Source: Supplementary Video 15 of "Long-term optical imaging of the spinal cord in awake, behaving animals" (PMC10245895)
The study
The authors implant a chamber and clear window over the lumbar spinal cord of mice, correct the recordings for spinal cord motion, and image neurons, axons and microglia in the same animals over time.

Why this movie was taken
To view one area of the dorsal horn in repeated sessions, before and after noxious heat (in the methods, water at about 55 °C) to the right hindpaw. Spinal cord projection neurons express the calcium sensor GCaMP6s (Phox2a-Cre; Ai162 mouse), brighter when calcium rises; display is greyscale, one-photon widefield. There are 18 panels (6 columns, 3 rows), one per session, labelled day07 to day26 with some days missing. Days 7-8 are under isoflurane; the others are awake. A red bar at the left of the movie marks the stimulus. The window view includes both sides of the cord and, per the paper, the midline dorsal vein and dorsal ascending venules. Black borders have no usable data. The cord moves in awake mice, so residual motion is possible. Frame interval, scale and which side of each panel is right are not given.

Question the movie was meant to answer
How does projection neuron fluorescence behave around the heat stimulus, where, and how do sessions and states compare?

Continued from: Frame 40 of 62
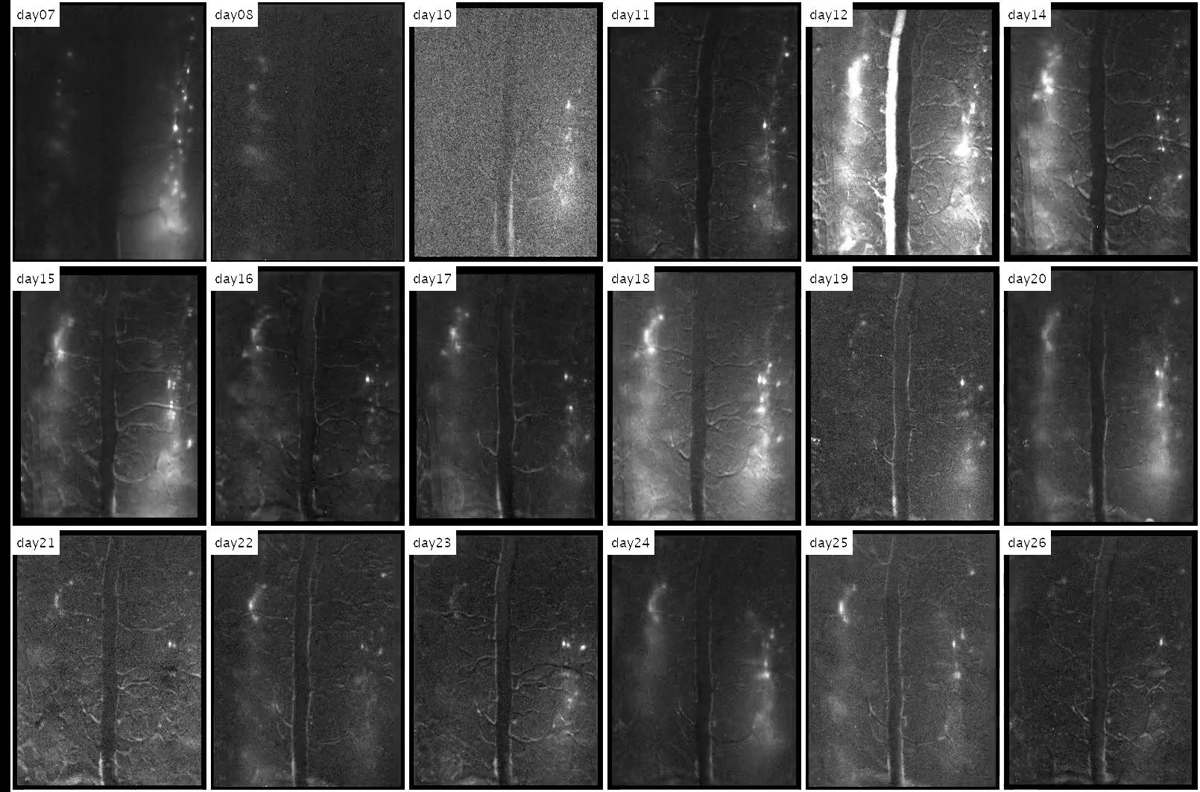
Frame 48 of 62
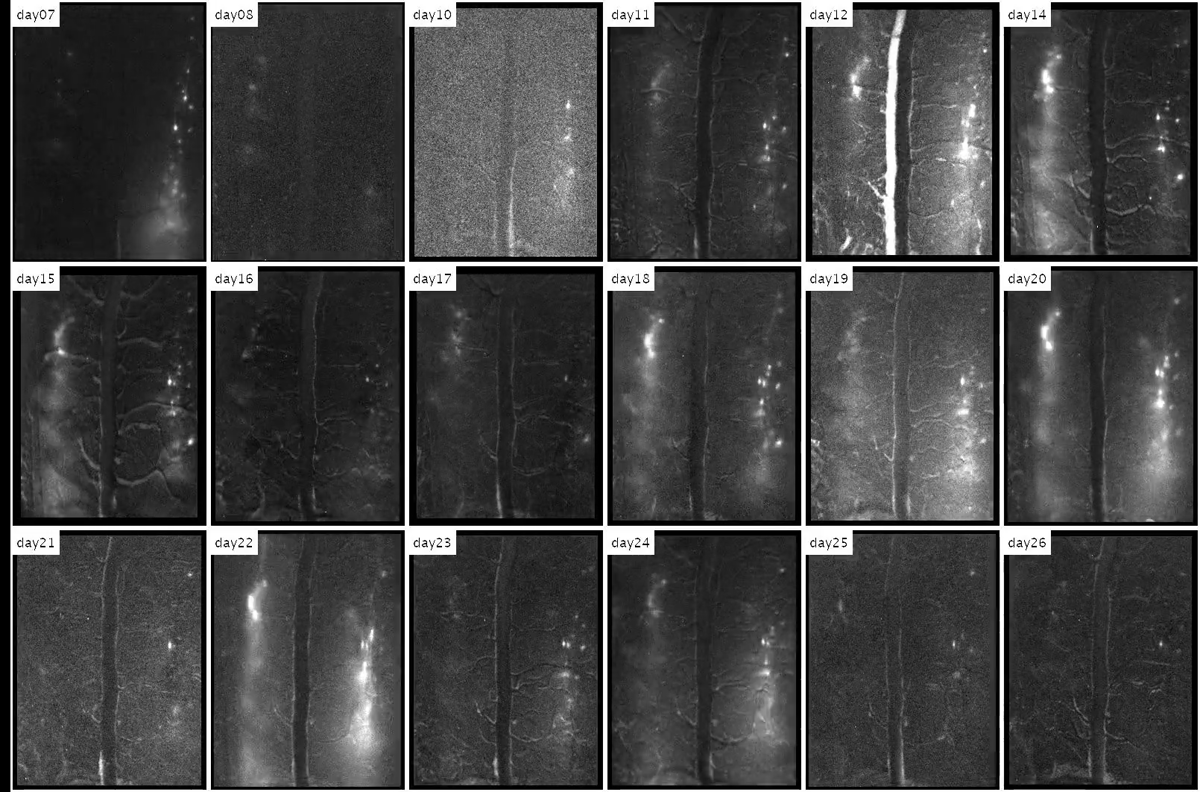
Bilateral bouts of projection neuron firing are recurring in awake sessions, each with its own timing. On day 22 the stimulated column rises first, then both columns flare within about two frames, including the elongated cluster across the midline. Day 18 peaks on both sides together, then the stimulated haze falls faster. Day 19, among the quieter sessions until now, brightens late on both sides, and on day 20 the opposite cluster leads before both columns rise. Day 24 clears its earlier bout and then rises again, mainly on the stimulated side. The variable leading side suggests that shared movement or arousal drive is probably shaped by local input.

Day 11 shows that the coupling can be loose: its mid-column cells and paw territory flare and fade, while the opposite cluster climbs only slowly and is still rising as they fall. Days 16, 17, 21, 25 and 26 are quiet. Dimming on days 12 and 15 is less certain, because sharpened vessels indicate movement.

Under isoflurane, the stimulated core re-fires weakly and briefly: on day 8 a patch with one clear soma brightens by about half and fades within a few frames, and later day 7's core interrupts its decay with a small rise. The anaesthetised circuit can still generate late bouts, but they are small and one-sided.

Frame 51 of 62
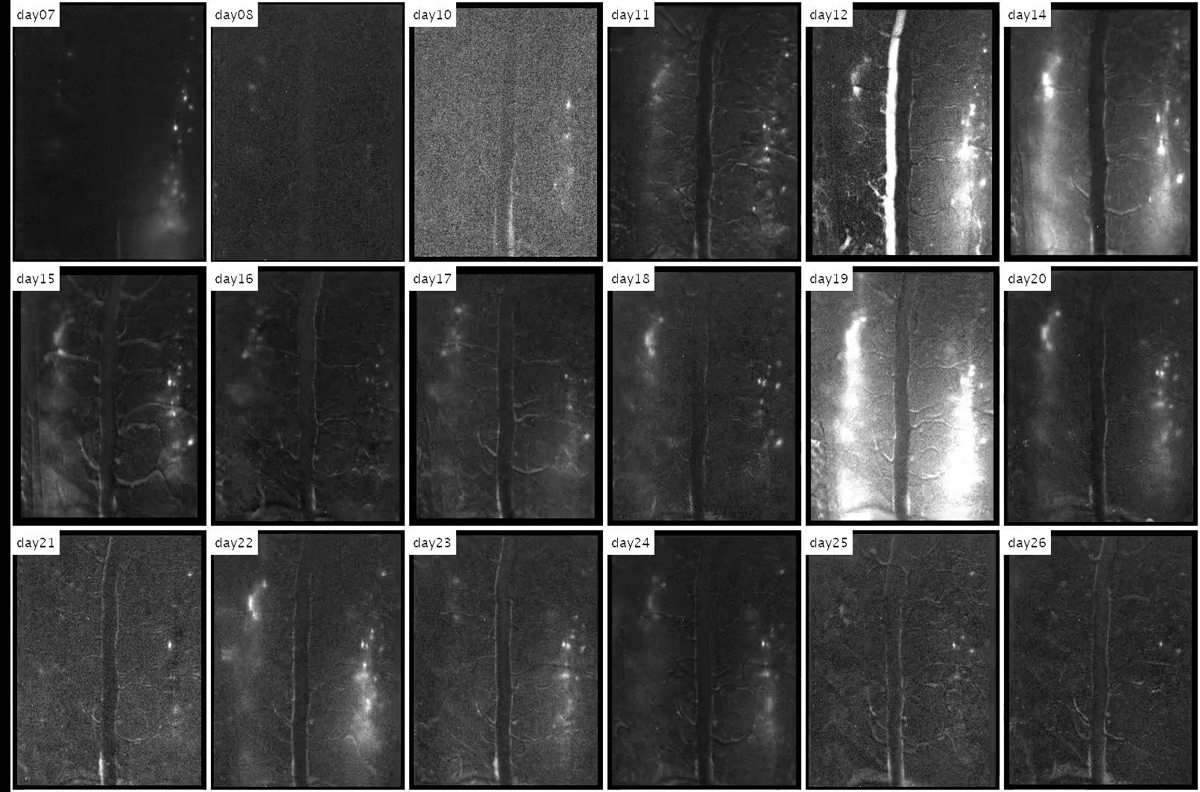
Projection neurons on day 19 are now firing in the strongest bilateral bout of that session, extending the late rise I noted. Calcium was already higher in the stimulated paw territory; the elongated cluster across the midline then brightens sharply within a frame, and both columns begin to saturate over the next two. The paw side nearly matches this session's heat response and the opposite side exceeds it, yet this comes long after the bar, so a shared movement or arousal drive is likely, perhaps acting on sensitised paw input. The midline vein stays darker than either column, so background brightening is probably scattered light from active cells and neuropil.

Day 14 joins last, its haze rising on both sides within one frame, although vessel edges soften then, so a focus shift may contribute. Day 12 brightens in its paw territory while the opposite cluster dims, which movement alone explains poorly.

Days 18, 20, 22 and 24 clear calcium on both sides, separate somata re-emerging on days 20 and 22. Under isoflurane, day 8's patches are almost gone and day 7 resumes its decay after its small rise.

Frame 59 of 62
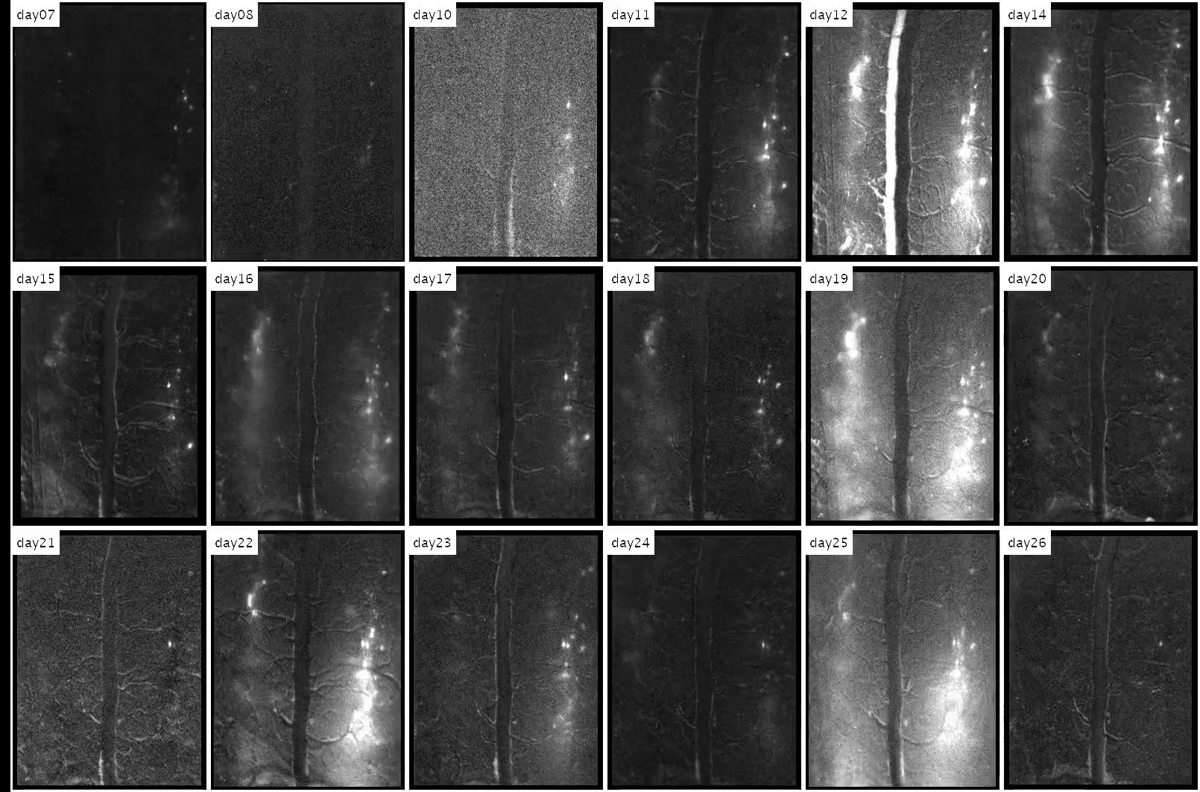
Projection neurons in awake sessions keep cycling through bouts, and the two sides of the cord can differ in how long activity lasts. On day 19 both columns stay saturated for several frames, most extensively opposite, then thin together; separate stimulated-side somata emerge first along the mid-column, while haze persists in the paw territory. Day 22 re-flares on both sides, but there the stimulated side clearly outlasts the opposite one. A shared movement or arousal signal probably starts such bouts, with local excitation and inhibition setting how long each side fires.

Day 16, previously quiet, rises across the midline first and then in stimulated-side cells; day 17 begins with stimulated-side haze before the opposite column climbs. Both have since faded from their peaks. Day 25 flares abruptly, mainly in the stimulated column with a weaker opposite rise, far too fast and late to be residual heat-evoked calcium. Day 11 again brightens mostly on the stimulated side.

Days 20 and 24 keep clearing calcium, while days 21 and 26 remain quiet. Under isoflurane, day 7's last haze thins to a few somata, and on day 8 a small stimulated-side cluster faintly brightens in an otherwise dark field, so anaesthetised activity is sparse but not absent.

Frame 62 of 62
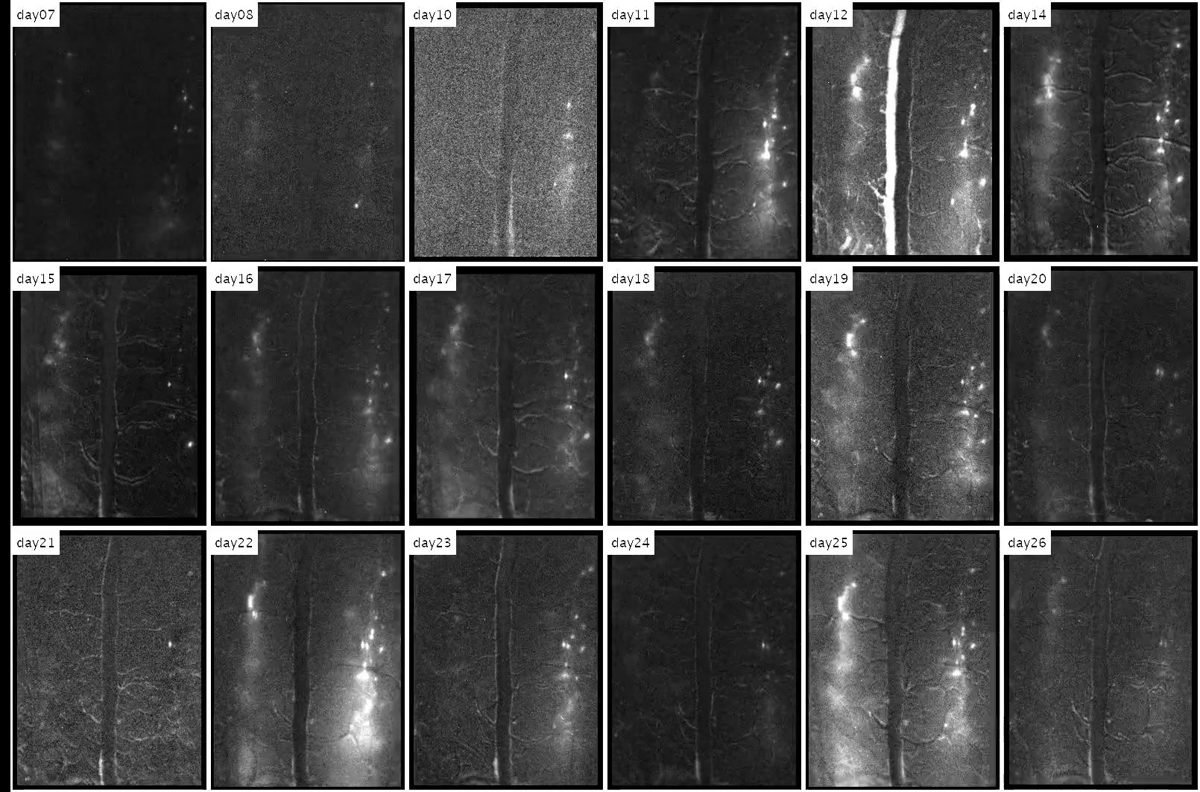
Activity on day 25 passes from the stimulated side to the opposite one. The paw territory peaks first and then resolves into separate somata; haze across the midline peaks almost with it, while the elongated cluster there climbs a frame longer and stays bright. The weaker opposite rise in my last note was only its beginning. This order fits commissural relay, but also a shared movement or arousal drive acting at different speeds on each side. Day 26 begins a much weaker bout in the same order, stimulated-side cells first and the opposite cluster just emerging.

Projection neurons on day 19 clear calcium on both sides, and now the opposite cluster outlasts the stimulated haze. Day 12 dims too, though sharper vessels suggest movement.

Under isoflurane, one stimulated-side soma on day 8 brightens over the last two frames beside the small active cluster, and faint haze appears across the midline on days 7 and 8; the whole day 8 field also brightens slightly, so its haze is uncertain. Late activity therefore persists under anaesthesia, but it is much sparser. Across sessions, the heat response is closely aligned in time, always strongest on one side and usually joined by the other in awake mice; later bouts vary in timing and leading side.

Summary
Phox2a-lineage projection neurons carry pain, itch and temperature signals from the dorsal horn to the brain, and GCaMP6s reports their calcium as a slow readout of firing. Before the bar (frames 1-10), calcium already rose and fell in unaligned bouts, mostly in the diffuse column. The stimulus bar was on in frames 11-20. Calcium began to rise on the compact-cell side, probably the stimulated one, at frames 13-14 in the awake sessions. It saturated a territory at one end of the imaged cord, consistent with convergence of paw nociceptors. The elongated cluster across the midline joined within about three frames in 11 of 16 awake sessions. By frame 17 most awake responses were shrinking under the bar, and separate somata reappeared at the edges; day 15 peaked and receded later. Under isoflurane, day 7 responded from frame 14 and day 8 from frame 16, without the opposite cluster; both then surged across the midline from frame 22, fading by frame 36. From about frame 25 to the end, awake neurons re-fired in one-sided or bilateral bouts, such as day 15 (frame 36) and day 19 (frame 51). The anaesthetised cord became almost quiet, with small late bouts (frames 44-49).

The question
The movie answers this partly. Heat raised projection neuron fluorescence most strongly in the same one-sided territory in nearly every session (frames 13-17), over about three weeks; day 12 was the weak exception. In most awake sessions, on days 12 and 16-25, heat also raised the opposite cluster above scattered light. Days 10, 11, 14 and 26 showed no such rise, and day 15 only a late one. Most responses fell while the bar was on, with no abrupt change at its end (frame 21). Anaesthetised responses were not absent: day 7 was strong and day 8 delayed, so isoflurane did not simply suppress them. Later bouts were far richer in awake sessions (frames 30-62). Saturation, differing panel contrast, unknown timing, residual motion and only two anaesthetised sessions, both the earliest, prevent comparison of amplitudes or separation of state from recording day. The side is inferred from the response.

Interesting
1. The opposite cluster joined the heat response in awake but not anaesthetised sessions (frames 14-17), and the same cluster took part in later bilateral bouts with a varying leading side (frame 48). Commissural relay or a shared arousal or movement drive could explain this. The timing is clear; the cause is uncertain, and recording day is confounded with state. Synchronised behaviour video, alternating awake and anaesthetised sessions, commissural silencing and a calcium-independent reference would test it.

2. The opposite side surged after the bar in both isoflurane sessions, starting in the same frame (22) although their heat responses began two frames apart, and day 7's stimulated side then flared again (frame 27). Unmarked stimuli would explain the shared start most simply; disinhibited commissural or descending drive remains possible. Sham trials with logged stimuli, then commissural silencing, would test it.

3. The heat response retreated towards a core inside the paw territory (frames 17-19), which could reflect graded recruitment, local inhibition or paw withdrawal. The retreat is clear, but scattered light may exaggerate the spread. Two-photon imaging with graded, contact-timed heat and inhibitory interneuron silencing would separate these.

